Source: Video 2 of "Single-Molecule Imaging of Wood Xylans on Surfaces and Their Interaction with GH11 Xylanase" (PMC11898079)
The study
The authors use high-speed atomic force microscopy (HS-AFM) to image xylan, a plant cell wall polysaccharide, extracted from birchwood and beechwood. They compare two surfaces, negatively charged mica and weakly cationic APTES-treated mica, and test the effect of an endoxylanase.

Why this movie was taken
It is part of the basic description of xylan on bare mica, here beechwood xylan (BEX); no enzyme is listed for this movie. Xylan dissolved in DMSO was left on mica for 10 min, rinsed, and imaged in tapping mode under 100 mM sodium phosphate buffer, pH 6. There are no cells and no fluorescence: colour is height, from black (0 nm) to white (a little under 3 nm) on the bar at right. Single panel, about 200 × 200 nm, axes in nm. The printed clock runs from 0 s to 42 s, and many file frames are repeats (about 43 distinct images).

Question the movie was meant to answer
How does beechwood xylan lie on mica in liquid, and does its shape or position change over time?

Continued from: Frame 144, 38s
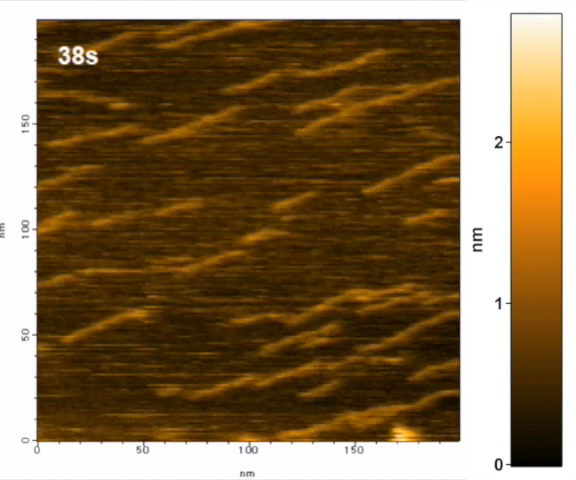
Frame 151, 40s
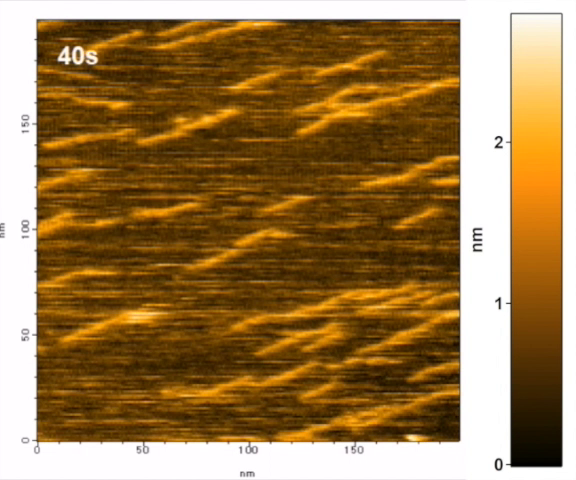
Loose xylan ends keep making and losing contacts while the chains stay adsorbed. At the stepped joint of the long upper chain, the two pieces remain offset at 39 s, then join into one line by 40 s. The left piece again ends roughly 15–25 nm short of them, where the gap had nearly closed, so that bridge was reversible. In the upper middle, the contact made at 38 s is lost again, while the short piece toward the lower edge rejoins its curved chain. Because most bodies of these chains hold their places, lifting and resettling of weakly held stretches is likelier than cutting or wholesale sliding, although scan-line noise could hide faint parts.

The lower-left chain is the former upper-left one, and its end is still the raised one: compact at 39 s and drawn out at 40 s, at the same site as before the jump. An attached end that coils and relaxes is probable; a small coil docking there repeatedly remains possible. The coil at the lower edge breaks into stripes at 39 s, then almost leaves view, fitting another weakly held hop. The overall brightening is probably height scaling.

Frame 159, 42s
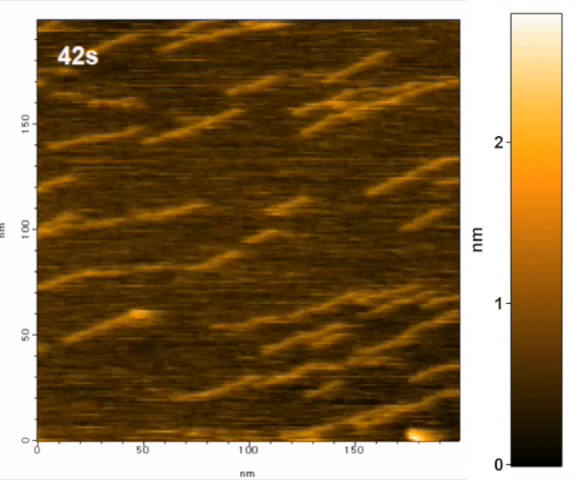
The long upper chain becomes continuous once more. The stepped joint near the centre stays closed at 41 s, with a faint, irregular stretch in the gap to its left. By 42 s that stretch lies flat and links the left piece to the middle one in a continuous line about 100 nm long, while the joint on the far side opens. The flanking pieces stay in nearly the same places, so a loose stretch settling into the gap explains the link better than a whole chain sliding. In the upper middle, two strands join at 41 s and part again by 42 s. Such reversals argue against cutting.

The lower-left raised end shrinks, then forms a compact knob at the same site, favouring an attached, fluctuating end, though a lodged coil remains possible. The lower-edge coil comes farther into view at 42 s, fitting weak adhesion. The dimming is probably height scaling.

Across the movie, beechwood xylan lies mostly extended and firmly adsorbed. Its ends and a few short or steep stretches fluctuate, and compact particles hop over it. How much the tip drives this remains unresolved.

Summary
Beechwood xylan behaves as a firmly adsorbed, persistent layer with loose parts. Many small contacts probably fix extended chains on mica, while ends, steep segments and some short stretches hold less firmly. At 0 s most chains already lie flat along one oblique direction, about 0.5 nm high. After correction for drift, well-resolved ends of several long chains stay within about 2–3 nm. Steep segments near the lower edge bend and resettle by 11 s, and one short isolated strand shifts by about 8 nm around 23 s. Compact particles 2–2.5 nm high hop up to about 40 nm in a second over chains without dislodging them, and others appear at 26–27 s.

At 35 s the imaged area jumps by about 73 nm. The lower half of the later view is the former upper half: the clustered strands, the long upper chain and the chain with the raised end all persist to 42 s. The shared alignment therefore extends only to adjoining surface.

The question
The movie answers how the xylan lies clearly, and whether it moves only partly. Beechwood xylan lies mainly as flat, extended strands sharing an oblique direction (0, 11 and 23 s), and much of the 23 s network is recognizable at 42 s. Shape and position do change locally: steep segments rearrange (0–11 s), chain ends and joints open and close (0–42 s), and compact particles travel tens of nanometres. The cause is unresolved, because tip force could drive much of this motion. Streaks and single-line spikes limit individual events, and one movie cannot give general mobility rates.

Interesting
1. A stretch of the long upper chain, up to 30 nm, comes and goes: bridged at 0 s, open at 11 and 13 s, thinly bridged at 17 s, open at 23–24 s, bridged at 42 s. The pieces on both sides keep their places, so a tail or loop that lifts and resettles is likelier than sliding. I am fairly sure of the reversals, less of the mechanism. Faster scans at several tip forces would help.

2. One chain end is raised in most images but flat at 12, 18–21, 23 and 25 s, always at the same site. It probably lifts and recoils while the rest stays anchored, perhaps because of local substitution or bound lignin. Repeated docking of a particle is possible. Imaging lignin-free or de-glucuronidated xylan would test this.

3. One orientation dominates, near 15° from the scan lines, but the early steep segments lie about 60° and 120° from it. In the birchwood movie the main direction is instead near 60–65°, with sharp kinks. This favours alignment by mica's hexagonal lattice, known to orient amyloid fibrils [PMC11476711], over a fixed scanning direction. Why one axis wins is open; rinsing flow may choose it. Rotating mica, rinse and scan separately would tell.

4. The hopping particles need not be xylan. Bright bodies in the birchwood movie without enzyme look anchored to chains, whereas particles in the beechwood movie with xylanase have a similar footprint and hop similarly. Weakly bound coils, aggregates or stray protein all fit; an empty-buffer control on the same tip and mica would test this.

